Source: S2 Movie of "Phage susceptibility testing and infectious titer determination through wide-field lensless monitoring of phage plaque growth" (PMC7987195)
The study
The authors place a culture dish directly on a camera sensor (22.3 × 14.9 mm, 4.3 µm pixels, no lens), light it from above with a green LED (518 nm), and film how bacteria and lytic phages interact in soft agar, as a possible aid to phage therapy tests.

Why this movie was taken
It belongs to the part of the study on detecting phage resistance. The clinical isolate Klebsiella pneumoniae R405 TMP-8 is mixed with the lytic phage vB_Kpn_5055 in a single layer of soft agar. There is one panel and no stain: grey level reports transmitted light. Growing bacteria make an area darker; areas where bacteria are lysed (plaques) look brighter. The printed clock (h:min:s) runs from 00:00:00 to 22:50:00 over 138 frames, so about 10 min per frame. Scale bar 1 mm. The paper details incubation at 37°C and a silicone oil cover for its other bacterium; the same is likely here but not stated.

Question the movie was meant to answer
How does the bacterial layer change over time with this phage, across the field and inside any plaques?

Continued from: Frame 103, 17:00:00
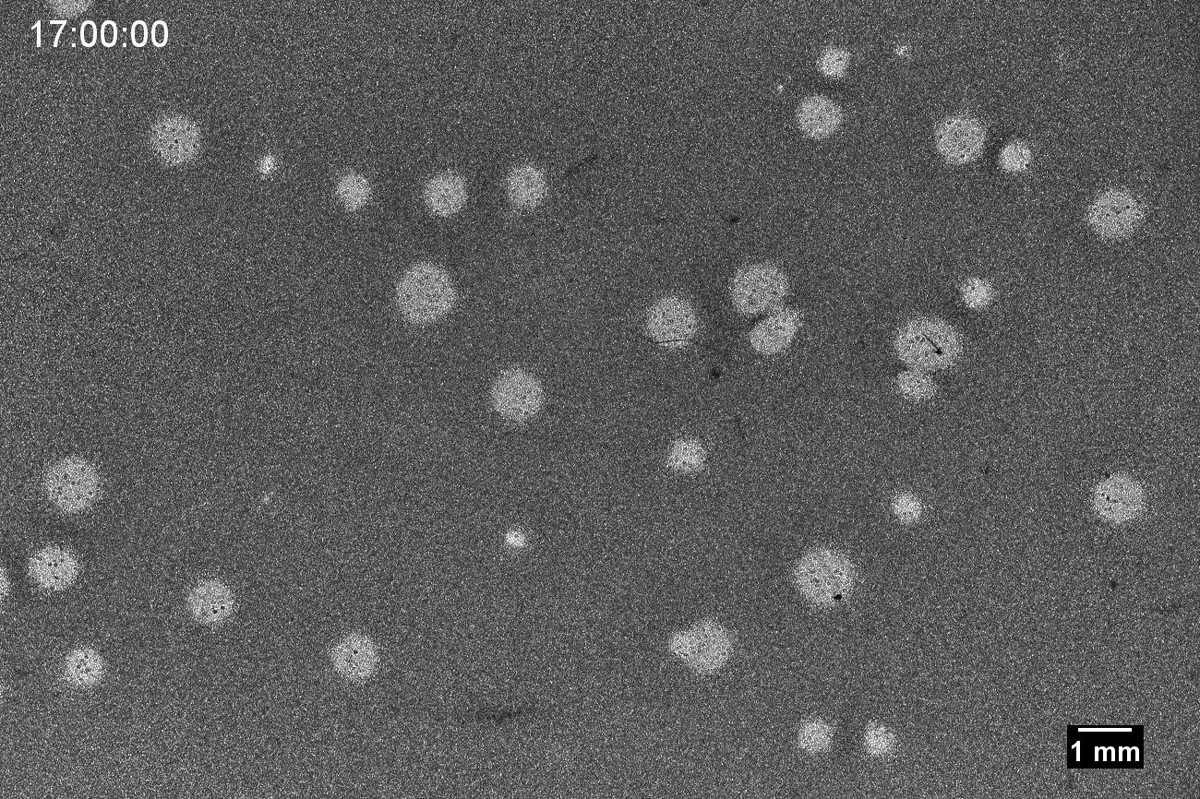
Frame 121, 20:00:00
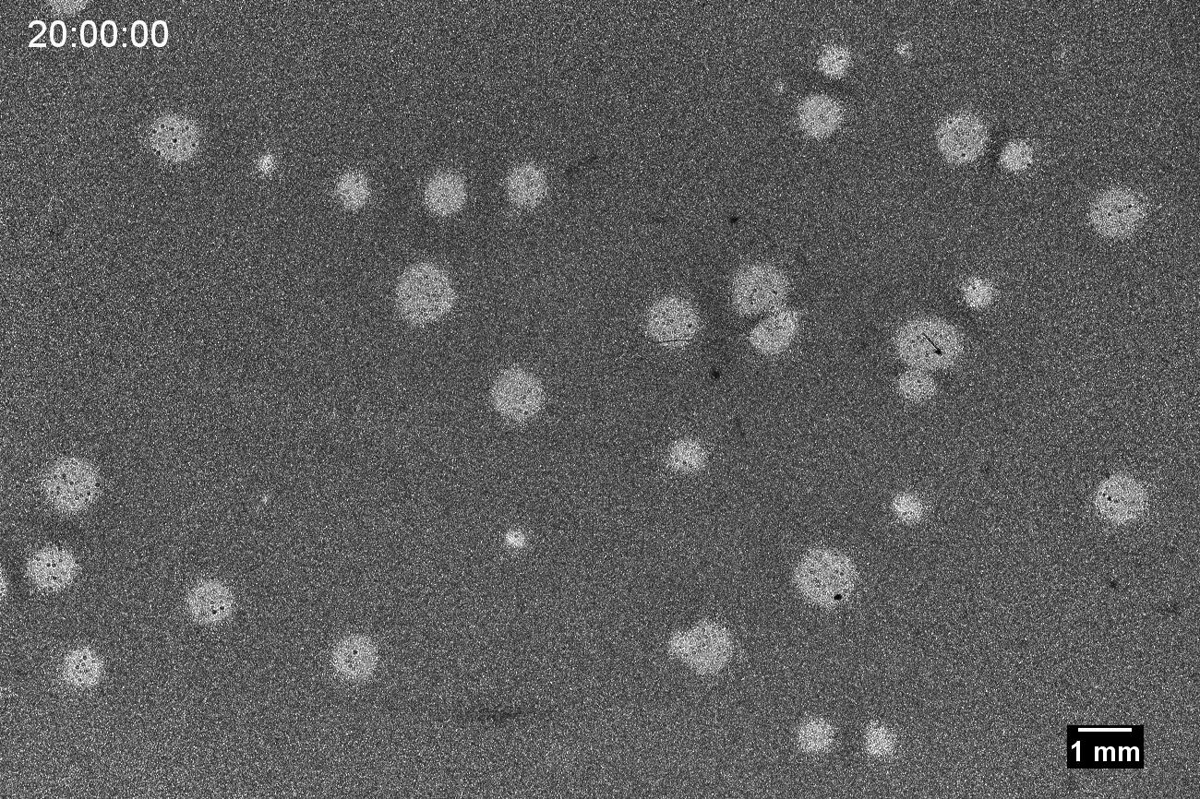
The Klebsiella lawn and phage vB_Kpn_5055 remain in stalemate: over three hours no new plaque opens, and the larger ones stay at about 1 mm. At even a tenth of the early front speed, plaques would have widened by more than 0.1 mm, so productive infection at the margins has essentially ceased. The bacteria there are probably in stationary phase, though receptor or capsule changes could help to protect them. The seam between the close pair right of centre remains distinct, and the tiniest late foci keep their contrast, so they are not being filled in.

Inside the larger plaques the dark points go on growing. Their combined shadow increases by about a third, more of them stand clear of the grain, and the strongest, in the isolated plaque near the right edge, now blocks about two thirds of the light there. They stay small and separate, so outgrowth is slow rather than vigorous. Bacteria that keep multiplying for hours inside phage-cleared gel are probably resistant: in Klebsiella, mutants that lose capsule can escape capsule-binding phages (PMC8583740). Temporary tolerance is not excluded.

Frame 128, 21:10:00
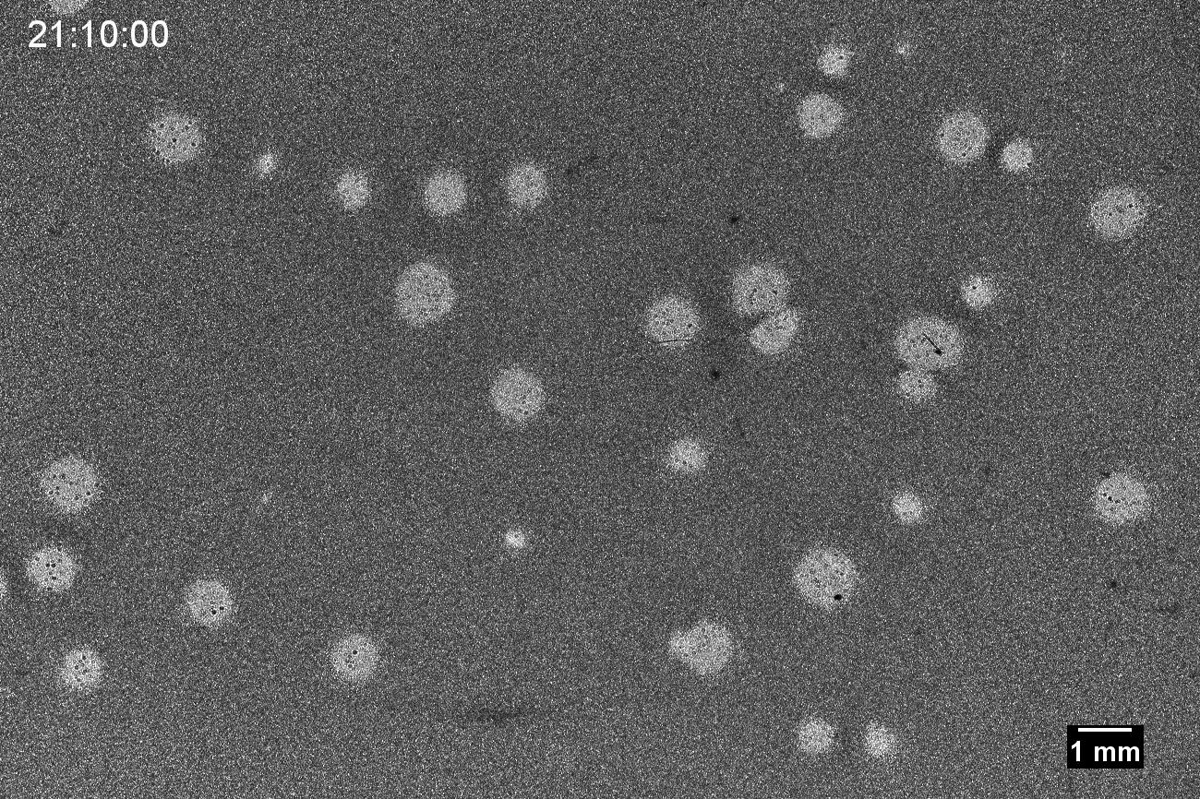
The Klebsiella lawn stays at a standstill: over these 70 minutes phage vB_Kpn_5055 opens no new plaque, the larger plaques keep their diameters, and the seams between close pairs remain. This continues to fit marginal bacteria that no longer support productive infection, probably in stationary phase, even if infectious virions are still in the gel.

The dark points inside plaques, such as those near the upper-left corner, the left edge and the right edge, hold their places. Several look slightly crisper; the change over so short a time is close to the grain, but it continues the steady darkening of earlier hours. Their absence before clearing, their emergence hours afterwards and their growth favour surviving microcolonies over debris, although clear gel also shows small shadows better than turbid lawn does. Only regrowth and re-challenge with phage could separate heritable resistance from temporary tolerance.

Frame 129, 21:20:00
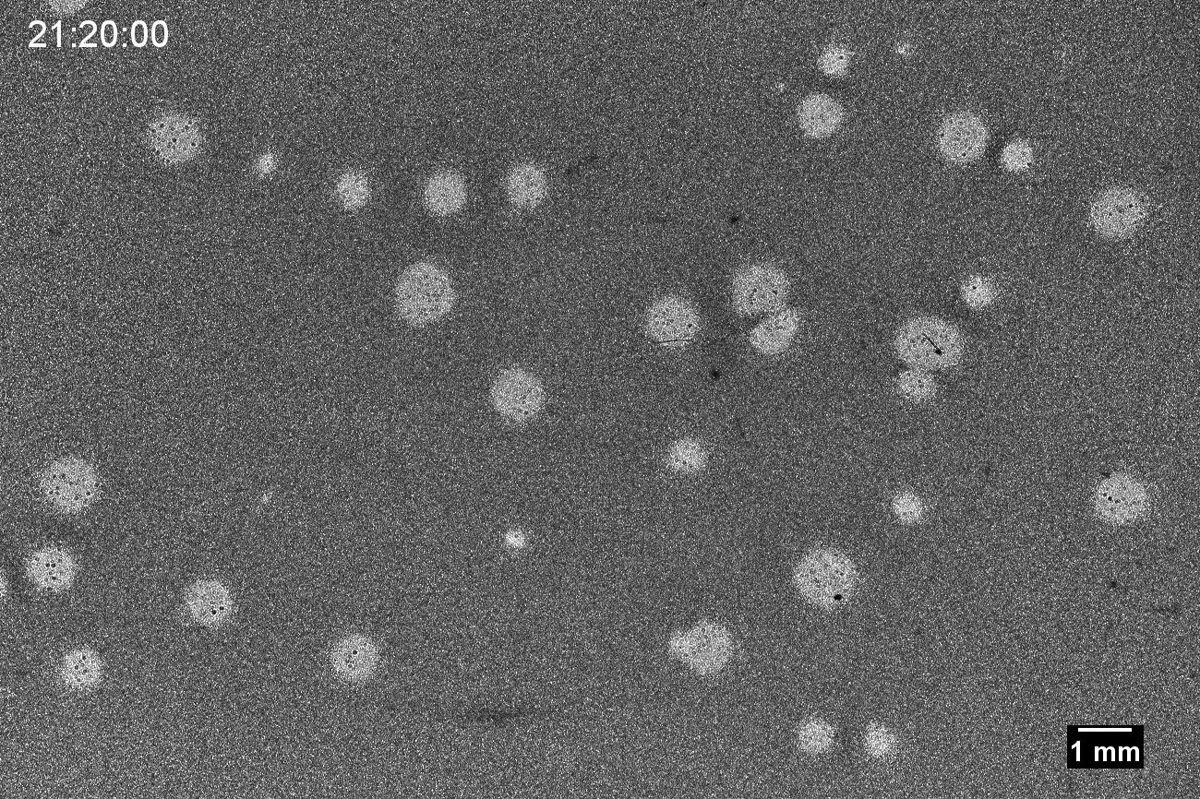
The Klebsiella layer shows no biological change over these ten minutes, and phage vB_Kpn_5055 neither widens a plaque nor opens a new one. The whole field turns about 5% brighter in a single step, evenly from edge to edge and in the cleared plaques as well as the lawn. Neither lysis nor lawn ageing would act so uniformly, so the lighting or exposure changed.

The row of dark points in the isolated plaque near the right edge keeps the same positions, as do the points in the large plaque below and to its left. Ten minutes is too short to reveal growth as slow as theirs. The seam between the oval plaque and its lower neighbour also persists, so bacteria there still escape clearing. The stalemate at the plaque margins stands.

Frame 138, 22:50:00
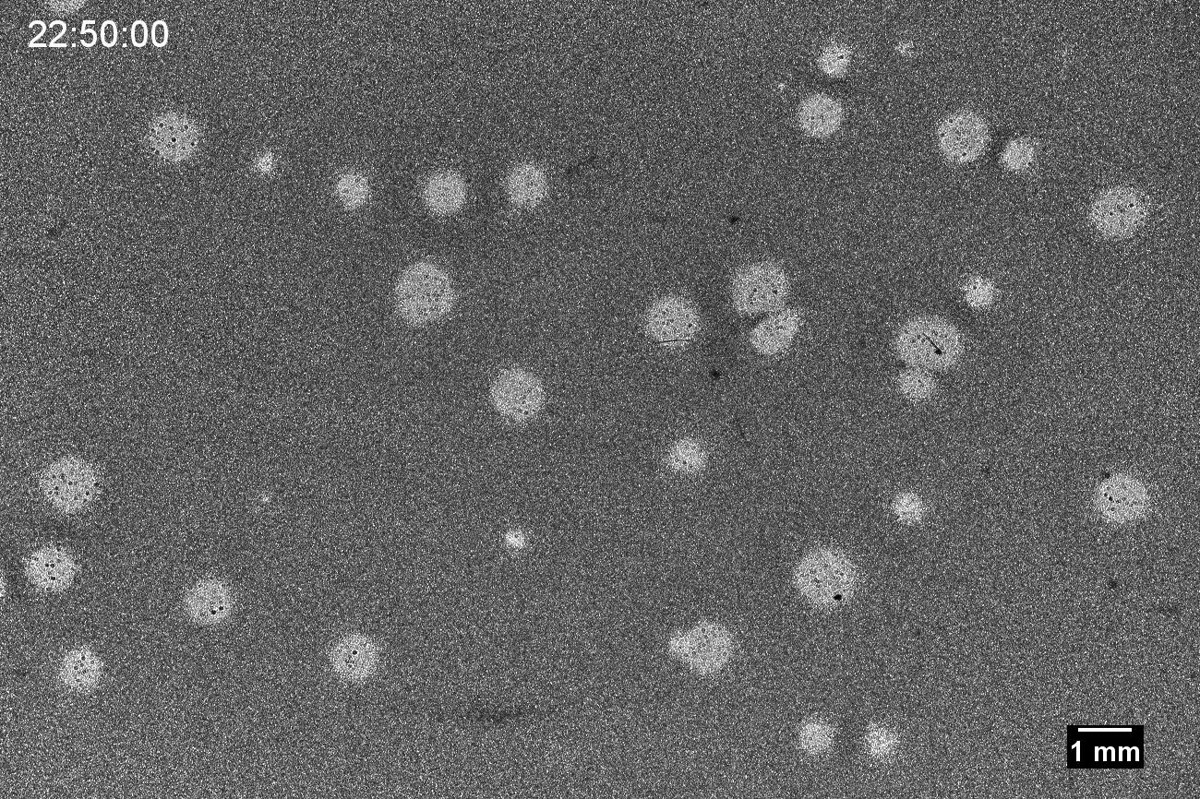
The Klebsiella lawn ends the recording in the same stalemate: over these 90 minutes phage vB_Kpn_5055 opens no new plaque, the larger plaques keep their diameters, and the seams between close pairs persist. The abrupt brightening of 21:20 holds without any new clearing, which supports a lighting change over renewed lysis. The marginal bacteria are probably still in stationary phase and unable to support productive infection, even if virions remain in the gel.

Dark points inside the plaques hold their places and change little in this last stretch, so their growth may be levelling off as nutrients run out. Over the preceding hours they emerged only within cleared areas and darkened steadily, which makes surviving microcolonies, probably resistant to the phage, the best reading. None has overgrown a plaque in almost 23 hours, so outgrowth is slow and confined to small, separate points. Whether they are mutants or merely tolerant cells would need isolation and re-challenge with phage.

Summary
*Klebsiella* grows as trapped microcolonies in the gel, while phage vB_Kpn_5055 multiplies by bursting them and diffuses to dividing neighbours. Debris changed at 00:10 and 00:20, so growth is judged from 00:20. Lawn turbidity was evident by 01:20, and about a dozen infection foci by 01:50. By 02:20 roughly thirty plaques had appeared at staggered times. Isolated plaques widened from about 0.6 to 0.8 mm between 02:30 and 03:00 (3.5-4 µm per minute per front), then at about 2 µm per minute until 03:30, and had stalled near 0.95 mm by 03:50, probably because dense, slowing hosts no longer supported productive infection. From about 04:30, pale zones formed around plaques, spread through the lawn and merged, becoming even by about 14:20; the whole lawn also paled slowly from about 09:30. Fine dark points appeared inside plaques from about 06:30 and grew darker and more numerous to the end without overgrowing any plaque. Even brightness steps at 01:50, 17:00 and 21:20 are probably lighting. Late drift carried outer plaques, with their dark points, up to about 0.2 mm outward relative to fixed specks, probably a gel or optical effect rather than spread.

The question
Largely answered. The movie shows how the lawn and plaques change: even growth, scattered lysis from 01:50, outward spread, then arrest by 03:50, with only a few hundredths of a millimetre of change afterwards. The lawn then passes through a patchy stage to a paler, even one. Inside plaques, cleared gel is plain at 05:00; distinct dark points in thirteen plaques then rise from none to about 13 at 09:30, 30 at 15:20 and 50 at the end. They were absent before clearing, move with the gel, and are almost absent from the *S. aureus* plaques of the companion movie. Slow-growing surviving microcolonies are the likeliest explanation, consistent with phage resistance. The movie cannot show whether they are heritable mutants or temporarily tolerant cells.

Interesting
1. Survivors grow in many plaques, with several points in each, more conspicuous in outer plaques than in central ones. Survival may be frequent, suggesting phase-variable capsule or tolerance rather than only rare mutation. Growth: fairly sure; resistance: moderate confidence; spatial pattern: low, since optics could produce it. Test: pick and passage points without phage, re-challenge, sequence capsule genes, and compare survivor counts with the inoculum.

2. Pale zones spread beyond arrested plaques (about 04:30 to 14:20). A diffusing capsule depolymerase could cause this without killing cells; another *Klebsiella* phage forms a halo only after its plaque is established (PMC9044933). Nutrient gradients are an alternative, and lawn ageing probably adds the later general paling. Spread: fairly sure; cause: low confidence. Test: spot phage-free enzyme on a lawn, stain capsule, and count live cells and phages across the zone.

3. Seams between close plaques stay dark to 22:50, more than 10% below the paled lawn, although phage probably reaches them from both sides. The bacteria may be denser, using nutrients left by cleared neighbours, and no longer infectable. Persistence: quite sure; cause: guess. Test: sample seams and distant lawn for cell density, then re-challenge with phage after regrowth.

